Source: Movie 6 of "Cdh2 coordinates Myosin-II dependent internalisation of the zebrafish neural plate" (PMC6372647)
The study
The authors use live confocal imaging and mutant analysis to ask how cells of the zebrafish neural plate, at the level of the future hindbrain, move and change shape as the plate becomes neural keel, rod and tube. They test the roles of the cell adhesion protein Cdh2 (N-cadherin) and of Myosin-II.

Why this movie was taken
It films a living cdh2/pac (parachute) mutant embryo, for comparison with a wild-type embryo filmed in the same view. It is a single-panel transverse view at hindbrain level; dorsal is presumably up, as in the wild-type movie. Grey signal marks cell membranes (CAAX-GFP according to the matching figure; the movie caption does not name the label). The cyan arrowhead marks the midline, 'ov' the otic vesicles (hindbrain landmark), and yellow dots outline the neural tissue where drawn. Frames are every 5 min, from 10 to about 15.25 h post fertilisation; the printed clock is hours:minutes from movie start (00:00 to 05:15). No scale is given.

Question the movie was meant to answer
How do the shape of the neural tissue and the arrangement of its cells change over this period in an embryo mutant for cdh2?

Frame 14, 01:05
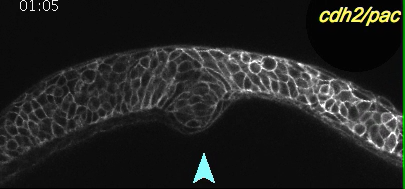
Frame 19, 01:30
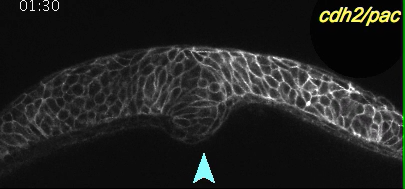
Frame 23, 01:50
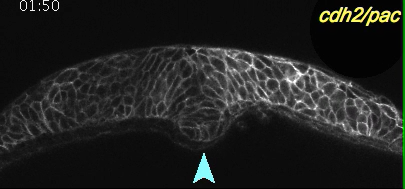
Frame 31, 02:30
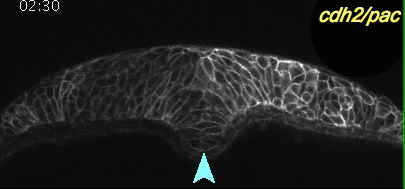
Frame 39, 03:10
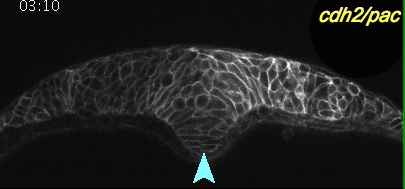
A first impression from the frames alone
A second, lateral zone of elongated cells on both flanks, which does not fit a single medial-to-lateral front. Frames: from about 01:20 to 01:35, slender oblique or upright profiles form far out on the dim flank. By 02:05 to 02:50 they make a distinct bundle there, while cells between this bundle and the medial palisade are still polygonal. On the bright flank, tall curved columns lie lateral to the whorl over the same period, so brightness alone does not explain the pattern. This weakens the summary's account of elongation spreading only outward from the midline. Inference: the lateral zone could be the neural plate border or pre-otic ectoderm epithelialising on its own schedule, or lateral neural plate polarising independently while the cells between lag. If it is neural, intermediate cells may be the ones most dependent on Cdh2. The bilateral arrangement makes a chance tilt of a few cells less likely.

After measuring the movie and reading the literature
One-sided tall cells beside a mutant brain plate
In one zebrafish embryo lacking the adhesion protein Cdh2, a separate patch of tall cells forms far from the midline, clearly on one side only, and tracking places most of them at or just outside the edge of the brain tissue, near the future ear, though no marker confirms what they are.

The first reader saw, in one cdh2/pac mutant, a second zone of tall cells far out on both flanks and argued that elongation does not spread only outward from the midline. What cannot be settled comes first: there is no marker, no 3D data and no second mutant, and the wild-type comparison did not reproduce the pattern by measurement.

On the left flank the zone is real. In frames 1-9 far-lateral and intermediate cells are equally round (1.49 and 1.50). In frames 21-30 far-lateral cells reach 1.90-1.95, close to the midline palisade (2.0), while cells between stay at 1.54-1.56, with intervals excluding zero. The fixed-zone excess is no longer significant from frame 31. Brightness cannot explain it, because this is the dim flank. On the right flank it is not confirmed: aspect ratio is first lower laterally, later modestly higher, and null or borderline once registered to the neural edge. The bilateral argument falls.

What are the left cells? The authors outlined the neural tissue in the last frame. Of 30 tall left profiles followed forward from frames 22-31, 21 end outside that outline, 6 on it and 3 inside; from the earliest three frames it is 15 of 17, from the latest two only 6 of 13. Tracing the outline backward agrees. Right-flank cells split 10, 3 and 11. Otic epithelialisation is reported from 12.5 hpf and a visible placode by 14 hpf. The best reading, at about 62%, is ordinary: mostly pre-otic ectoderm and its border with the plate becoming columnar, a neighbouring tissue rather than a second neural front. Position is seen; identity and cause are inferred.

Evidence against this: onset is up to an hour earlier than the cited epithelialisation; Fig. 5a' draws the bundle inside the neural tissue; and although wild type appears to have a lateral fan, its outside-minus-inside difference is negative, slightly positive, then null. Wild-type neural cells inside the edge (1.73-1.89) are more elongated than those in the mutant (1.47-1.73). A lag of intermediate neural cells without Cdh2 is therefore possible, but rests on one flank per genotype.

The source shows the bundle unlabelled; I found no description of it, and mutant elongation is not plotted in the figures viewed. Pax2a and sox3 reporters in several mutants and siblings would decide.

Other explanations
1. Edge-of-plate neural or crest-border cells becoming tall on their own while intermediate neural cells lag (about 23%). For: 9 of 30 tracked left cells end on or inside the outline; the mid-stage outline in Fig. 5a' encloses the bundle; intermediate cells 12-60 px inside are rounder in the mutant left flank (1.47-1.73) than wild-type cells 14-70 px inside (1.73-1.89). Against: 21 of 30 end outside; magnification and axis of elongation differ between the two movies, so the comparison is loose.
2. Section effect, cells entering the plane, or passive compression (about 13%). For: single plane, one flank, right-side tracking errors up to 9 px, right flank gives an even split. Against: the left bundle moves coherently for about 100 min; left round-trip error is 1-4 px.
3. Brightness or display effect (<2%): the bundle is on the dim flank and the zone is isodiametric in frames 1-9.

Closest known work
Nearest opened: PMC5476427, wild-type zebrafish otic placode epithelialising from 12.5 to about 18 hpf. Same place and nearly the same time; no cdh2 mutant in the passages read. What would be left as new is only that tall lateral cells appear, on one flank of one cdh2 mutant, while neural cells between them and the midline are rounder.
PMC3229493 (opened): pax2a+ otic cells at 12 hpf converging into a visible placode by 14 hpf; Integrin-a5, not Cdh2.
PMC12509490 (opened): cdh2 mutant neural plate surface dynamics at 11.5 hpf; no lateral columnar zone in passages read.
PMC4022452 (opened): mesoderm and neural plate movement; no such zone in passages read.
PMC2946559 (abstract only): inner-ear precursors elongate to form the placode.

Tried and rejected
The claim that wild type repeats the pattern, made from images, was tested in edge-registered form and did not hold by measurement; it is now stated as visual only. Fixed-x bins over all cells (mutant; a check, wild type) were noisy and replaced. A first detection of the yellow outline gave a wrong range (243-321) because it missed dim dots; corrected to 86-323. The bilateral claim was rejected: right tall cells are 24 of 164 and split 10 outside, 3 on, 11 inside. Movies 5 and 7 were unsuitable.

